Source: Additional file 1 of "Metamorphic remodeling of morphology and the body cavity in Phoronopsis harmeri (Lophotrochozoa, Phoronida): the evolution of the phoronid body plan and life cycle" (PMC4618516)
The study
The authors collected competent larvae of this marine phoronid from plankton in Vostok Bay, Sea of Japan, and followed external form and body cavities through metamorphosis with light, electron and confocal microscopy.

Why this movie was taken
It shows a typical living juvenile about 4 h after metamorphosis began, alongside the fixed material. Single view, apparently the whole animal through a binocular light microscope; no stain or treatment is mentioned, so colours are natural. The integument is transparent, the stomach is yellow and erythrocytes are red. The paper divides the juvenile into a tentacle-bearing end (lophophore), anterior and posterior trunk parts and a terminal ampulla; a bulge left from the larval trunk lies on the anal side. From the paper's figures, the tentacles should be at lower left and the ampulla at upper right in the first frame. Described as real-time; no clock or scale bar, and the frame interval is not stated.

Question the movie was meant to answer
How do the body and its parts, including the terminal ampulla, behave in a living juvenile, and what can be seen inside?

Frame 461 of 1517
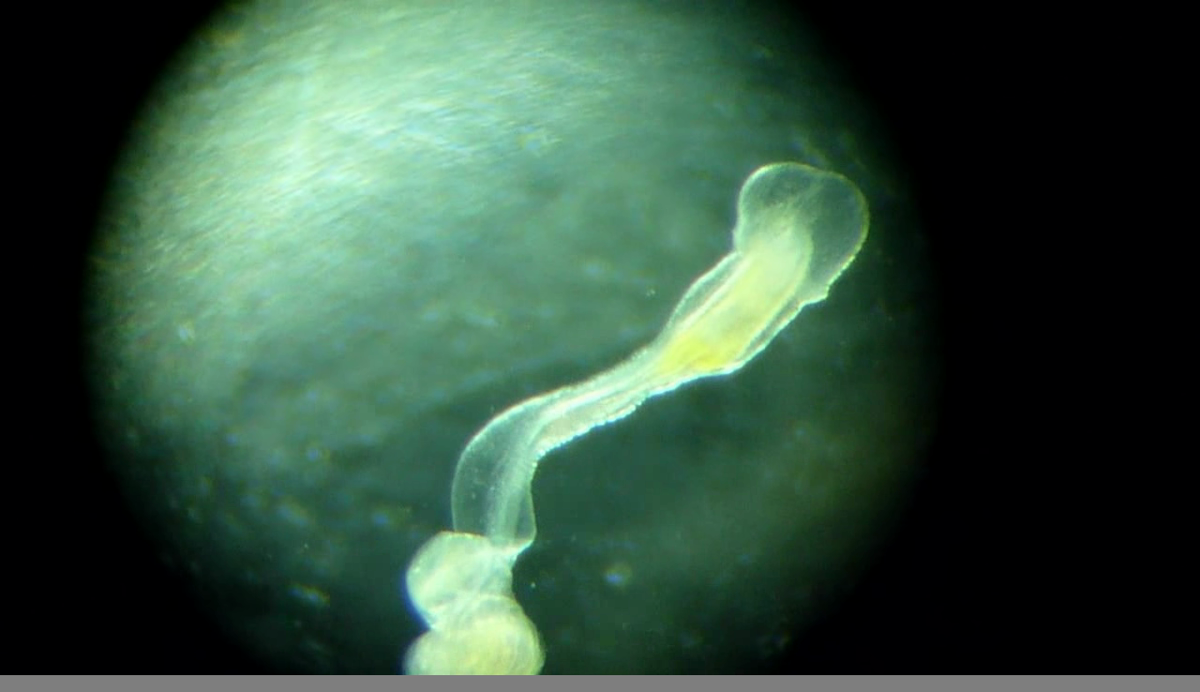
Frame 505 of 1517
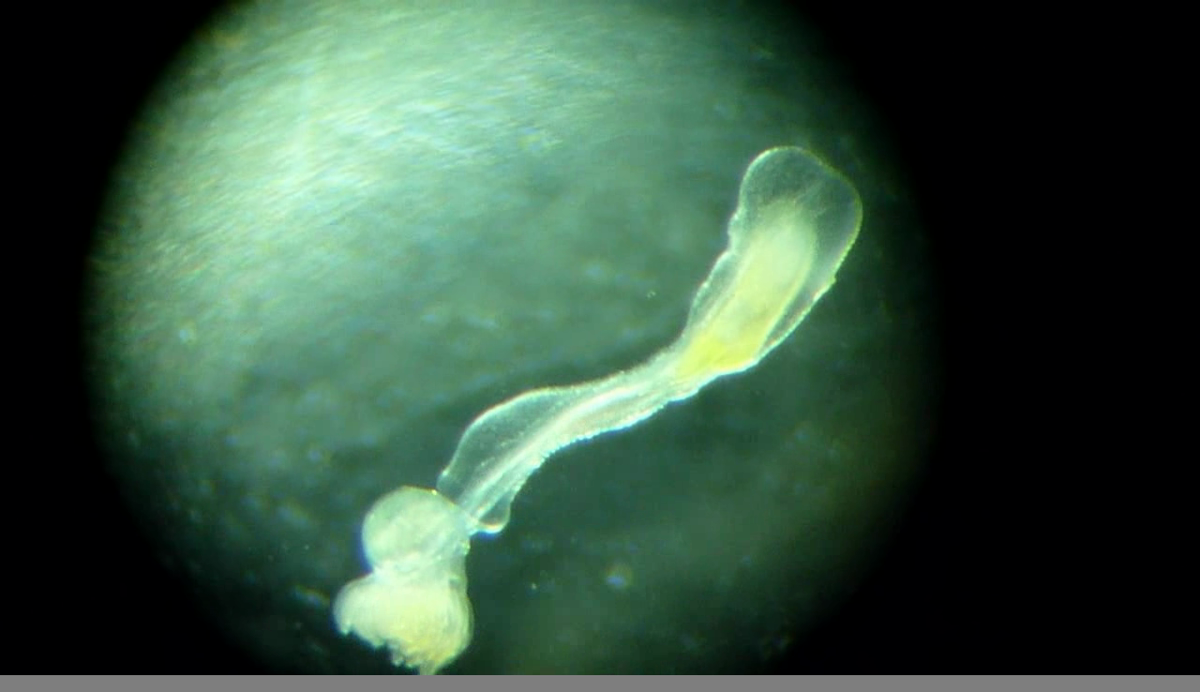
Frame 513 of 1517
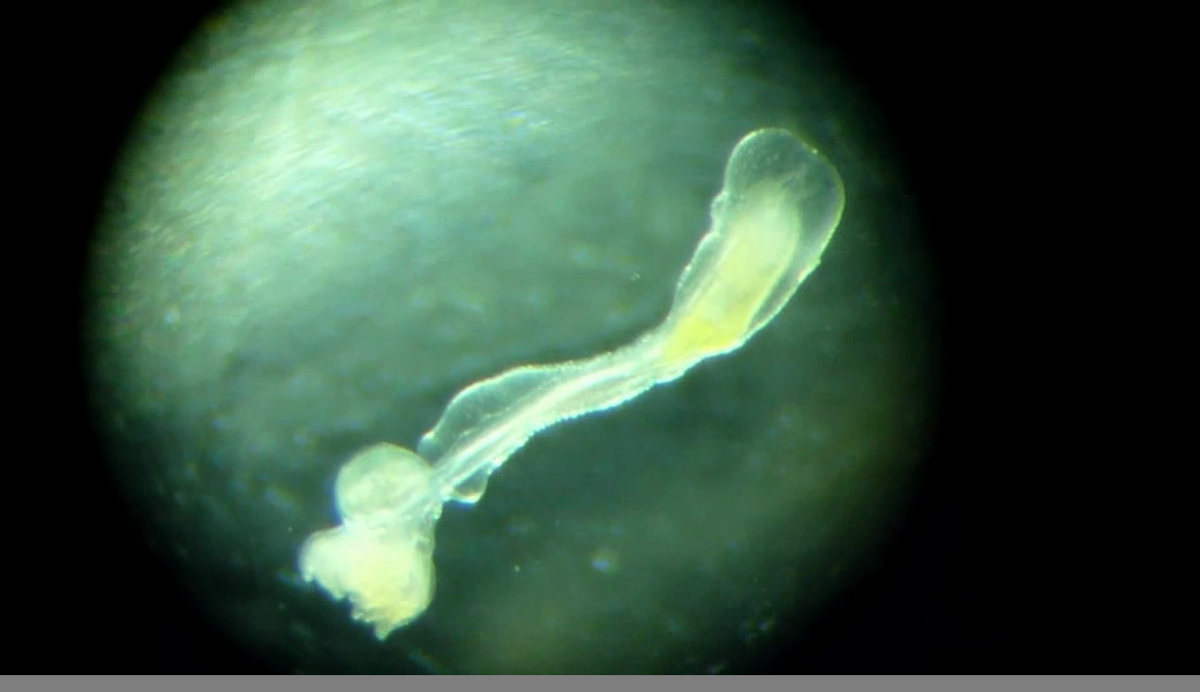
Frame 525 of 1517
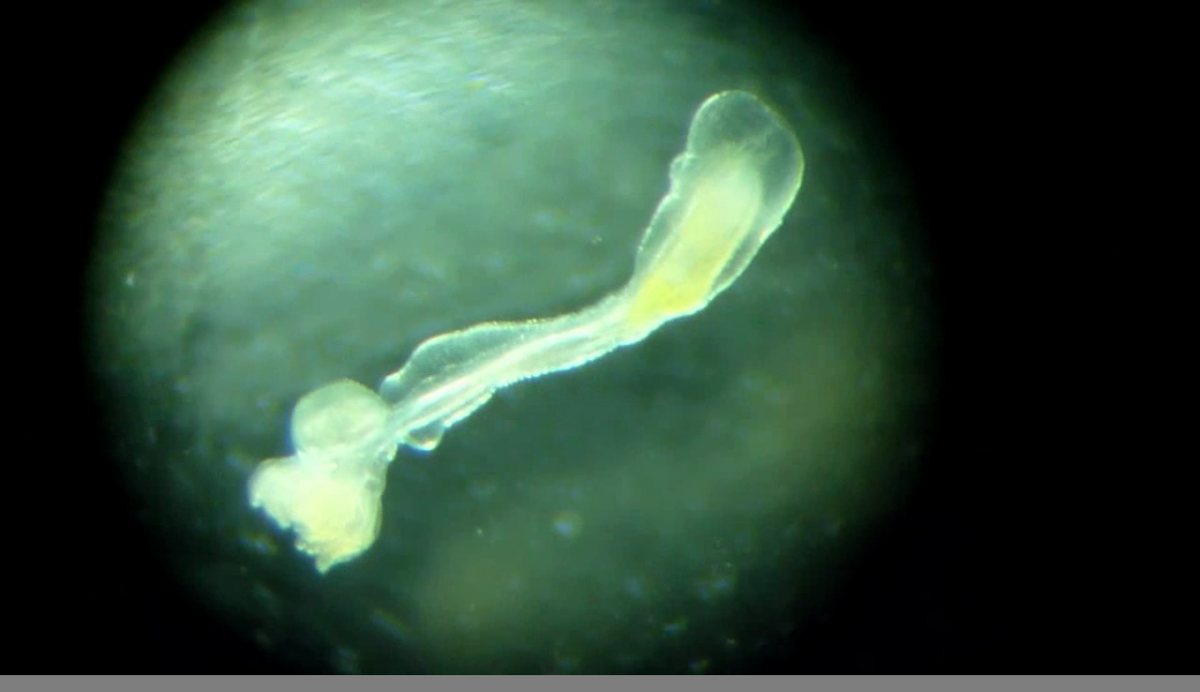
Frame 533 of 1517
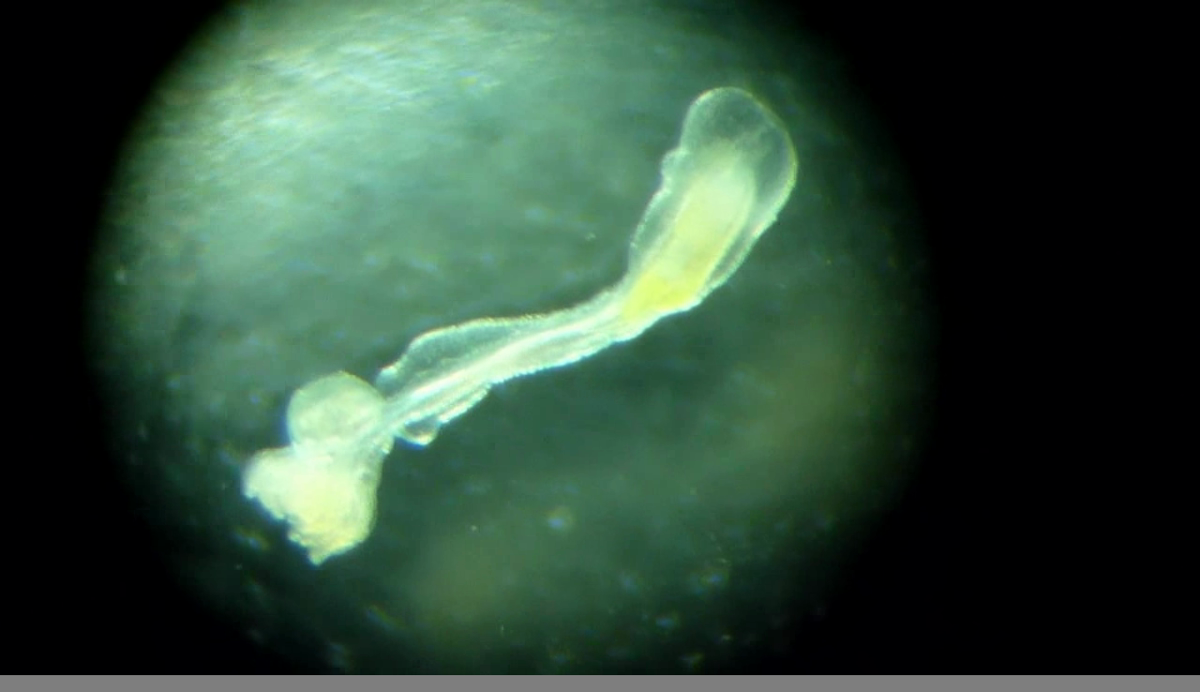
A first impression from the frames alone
The recurrent pouch may be a separate fold or blister of wall rather than a simple outward bulge of the trunk coelom. Seen: the pouch is smooth and clear, and begins abruptly where the crenated wall ends. In 564-650 and 1213-1300 a second lengthwise contour lies inside it, roughly continuing the line of the crenated wall toward the lophophore. The pouch recurs in the same region with a similar rear limit. Inference: the outer layer could lift from an inner muscular layer, or the pouch could be a compartment or junction fold left where the everted metasomal wall meets larval tissue. A simple overlapping fold of one wall would look similar. The earlier notes treated it as trunk coelom or slack wall, but did not consider the inner contour.

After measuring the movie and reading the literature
Clear pouch behind tentacles is probably trunk cavity
In one filmed newly transformed phoronid worm, a clear pouch swells and shrinks behind the tentacles; a published section of another worm of the same age suggests that it is ordinary body wall bulging over the trunk cavity, and that the line inside it is the edge of the gut and main blood vessel rather than a second wall layer.

The decisive tests, dye in the trunk cavity and a section or second view of the filmed animal, cannot be done with this movie. What follows rests on one live animal and one published section of another.

Four hours after metamorphosis begins, the juvenile has a soft, transparent trunk around a bright core of oesophagus and ventral blood vessel. The first reader saw a clear pouch opposite the anus, just behind the lophophore, with a second line inside it, and asked whether the wall had split or formed a separate fold.

The observation holds. The pouch is there from the first frame, flattens when the animal curls, returns as a knob near 490-520 and lengthens into a lens by 541-634. Between 538 and 922 its depth went from about 18 to 8.5 and back to about 20 pixels with little change in length. It is not always smooth.

The interpretation is not supported. Fig 9b, a sagittal section of a 4-hour juvenile, cuts a bulge on the same side at about the same level: one wall, with trunk coelom inside that is open in front and behind. Fig 10b draws the bulge at this age with the ventral vessel passing beneath it and muscle bands at both ends, and Figs 2c and 2d draw it earlier. The text I read does not describe it.

The movie alone is weaker evidence. In 6 of 12 frames sampled from the later episode the beaded line runs forward beyond the pouch, as a vessel or gut edge could; in the earlier episode it does so clearly in 0 of 12, and in 7 of those the pouch looks like a closed loop, which fits a blister. Dark-space width rises with pouch depth (0.74), which fits either view; inner-line distance does not follow depth (0.14). A simple fold may add to the beads.

Other points count against certainty. The sectioned bulge is small, and Fig 2e, also captioned 4-hour juvenile, draws none. Wall thickness could not be resolved. Behind the sectioned bulge the wall changes in texture, so the pouch may sit where larval and everted wall meet; no marker tests this. The one other movie shows only the rear end.

I conclude, at about 85%, that this is ordinary body wall bulging over trunk coelom, already sectioned and drawn by the authors. The cause of the swelling is untested. What remains new is only its repeated swelling and shrinking in one live animal.

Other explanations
Separate blister (outer layer lifted from the muscle layer): about 5%. For: sharp rear limit; closed-loop look in 7 of 12 earlier frames and at 1222-1246. Against: one wall over open metacoel in Fig 9b, whose caption says the blastocoel is obliterated. Apparent wall thickness (10 px pouch, 11-14 px behind) does not discriminate, because the rear value includes the core and blur.
Simple overlapping fold, or near or far edge of one wall seen through the body: about 9% as the main source of the inner line; may add to the beads at 1249-1339. For: doubled contours arise from folding in the other movie. Against: none decisive.
Artefact: about 1%. The structure moves with the animal through many frames.
Junction of larval wall with everted metasomal wall: about 25% as the reason for the position; compatible with metacoel inside, so not exclusive of the above. For: in Fig 9b the wall becomes thinner and dark-dotted behind the bulge. Untested: no marker of wall origin.

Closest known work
Nearest: PMC4618516 (opened), same species, stage and structure in a section and drawings. Left as new: only the swelling and shrinking of this bulge in one live animal, visible in the authors' own movie.
PMC3658900 (opened, passages on metamorphosis): coelom pressure everting the sac and rebuilding of anterior muscles; no pouch in the passages read.
PMC4026883 (opened by word search only): juvenile nervous system; no pouch found.
PMC11480640 (opened by word search only): Phoronopsis has an epidermal collar fold at the lophophore base; adults described, no juvenile origin in the passages returned.

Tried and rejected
Contour roughness as a test of smooth versus crenated wall: failed its positive control. Core red/green ratio as a measure of vessel filling: 0.70-0.77, rising with pouch depth, the opposite of a simple exchange between vessel and pouch, but probably confounded by brightness; not used. Inner-line distance against depth: no relation (0.14). Apparent wall thickness: limited by blur and by the core behind the rear wall. Tracking after about frame 930: failed when the lophophore overlapped. Forward extension of the inner line: present in 6 of 12 later frames, 0 of 12 earlier, so my first, broader wording was narrowed. Searches for juvenile collar-fold development and live juveniles gave no closer paper.

